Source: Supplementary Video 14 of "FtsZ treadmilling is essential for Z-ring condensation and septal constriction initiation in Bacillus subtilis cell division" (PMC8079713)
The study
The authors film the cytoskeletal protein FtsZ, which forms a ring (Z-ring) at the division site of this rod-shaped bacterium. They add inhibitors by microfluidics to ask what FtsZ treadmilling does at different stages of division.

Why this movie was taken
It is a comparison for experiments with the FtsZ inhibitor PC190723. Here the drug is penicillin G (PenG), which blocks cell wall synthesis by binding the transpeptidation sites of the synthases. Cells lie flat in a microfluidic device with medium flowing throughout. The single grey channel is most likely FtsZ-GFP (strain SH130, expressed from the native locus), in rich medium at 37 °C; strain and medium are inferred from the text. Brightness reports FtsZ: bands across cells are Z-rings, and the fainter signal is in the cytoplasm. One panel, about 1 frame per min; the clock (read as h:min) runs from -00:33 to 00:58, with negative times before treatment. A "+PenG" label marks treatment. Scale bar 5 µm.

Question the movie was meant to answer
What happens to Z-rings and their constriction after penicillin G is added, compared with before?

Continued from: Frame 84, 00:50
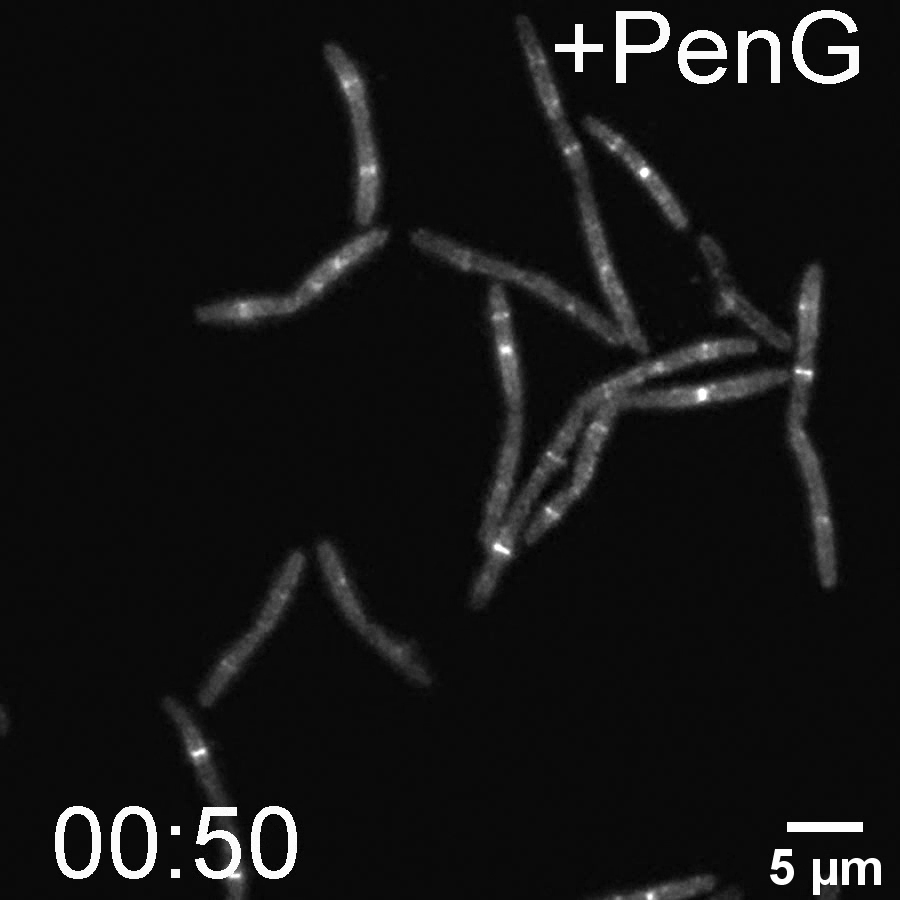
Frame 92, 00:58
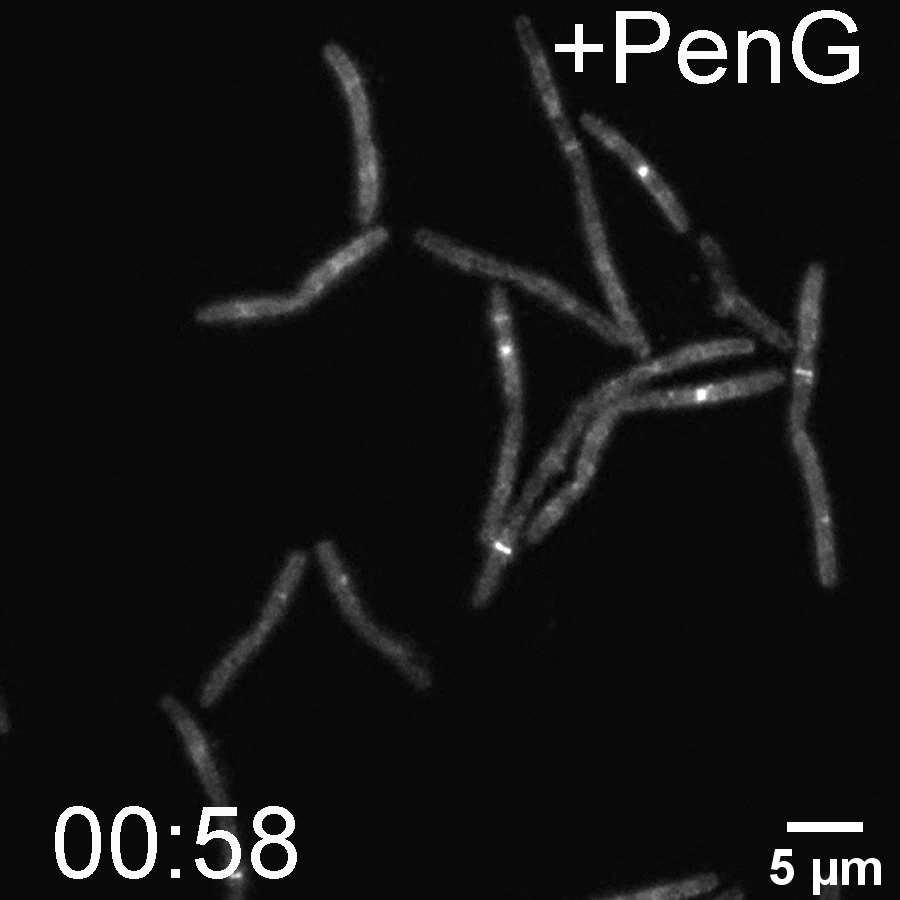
Penicillin-treated cells keep losing Z-rings by disassembly, and the losses now include cells that have not visibly leaked. In the cell at the lower-left edge, a bright full-width ring weakens from about 00:53 and is gone by 00:57 without narrowing, while the cytoplasm around the site stays bright. The upper-left chain likewise loses its last diffuse bands but keeps its cytoplasmic FtsZ. Lysis is therefore not required. Subunits have probably returned to the cytoplasm as filaments lost GTP or their membrane anchorage, perhaps after energy failure, though neither was measured.

The lower central cells lose several bands by 00:58, yet one neighbouring full-width ring stays bright, as do compact rings in the cluster and upper-right cell. Developmental stage thus does not predict survival. The right-hand rod keeps its length, and no surviving ring visibly constricts.

Overall, penicillin stalls constriction at most early and late sites while FtsZ initially persists, although a nearly closed septum may still seal; ring loss comes mostly later, probably as a secondary effect of wall and cell failure.

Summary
FtsZ polymerises at midcell into a Z-ring and recruits the enzymes that build septal wall. As the septum closes, the ring shrinks and disperses, and FtsZ reassembles at the daughters' division sites. Before treatment (-00:33 to -00:01) this cycle ran steadily: rings condensed and shortened, and compact rings gave way to two new bands within about 2-4 min. The right-hand rod grew from about 6.3 to 17.5 µm.

After penicillin G, new bands still formed, but many compact rings persisted beside them (00:02-00:17). Most full-width rings stopped visibly narrowing. Elongation slowed at once to less than half its rate and stopped by about 00:24, while FtsZ signal per cell kept rising. This fits failed crosslinking in septum and sidewall while protein synthesis continued. Cells then failed one by one: the right-hand rod's lower sister shrank by about 1 µm within a minute at 00:26 and lost its young bands by 00:28, part of the upper sister shrank at 00:37, and one pair probably lysed at 00:34-00:36. Ring loss became widespread between 00:44 and 00:58, including in cells that kept their cytoplasmic FtsZ. A few bright rings survived to the end.

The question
Penicillin G stalls constriction while leaving most Z-rings assembled at first. Before treatment, rings narrowed from about 1.1 to 0.7-0.9 µm in under 10 min and turned over. At 00:17, compact rings that should have dispersed remained, and full-width rings stayed about 1.2 µm wide in the upper-left and lower-left chains. Some narrowing continued for a few minutes, perhaps before inhibition was complete, and one nearly closed septum probably sealed slowly. Rings later faded mostly without narrowing (00:38-00:58), which I read as disassembly, probably secondary to cell failure. The movie answers the question partly: ring persistence and later loss are clear, but the constriction arrest is inferred from FtsZ alone, without a membrane or wall marker. Slow or slight narrowing could be missed, and treadmilling is not resolved at this frame rate.

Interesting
First, new bands assemble beside persistent old rings (00:02-00:17). Site selection probably does not wait for septal closure. Sudden cell shrinkage hints at which septa are open: in the rod's lower sister the cytoplasm brightens on both sides of the old ring at once (00:26), but in the upper sister only up to the old ring's site (00:37). I am sure of the overlap, less sure of septal state. A membrane dye with photobleaching of a cytoplasmic marker would show whether the daughters are still connected.

Second, cell failure comes as abrupt, cell-by-cell steps, and ring loss can follow within minutes or happen without visible leakage, as in the lower-left edge cell (about 00:53-00:57). Loss of turgor, membrane potential or GTP could release FtsZ without lysis; a divisome that no longer works may also hold it less well. The steps are clear, the cause speculative. Imaging FtsZ with a potential-sensitive dye, and with FtsA, would show which fails first.

Third, ring survival varies and stage does not predict it: at 00:58 bright rings remain beside ringless neighbours, and the right-hand rod's upper sister lost its old ring but kept a newer one. Local wall damage or divisome composition might decide this; I am moderately sure of the pattern. Many tracked cells carrying tagged PBP2B, with septal wall labelling, could test it.

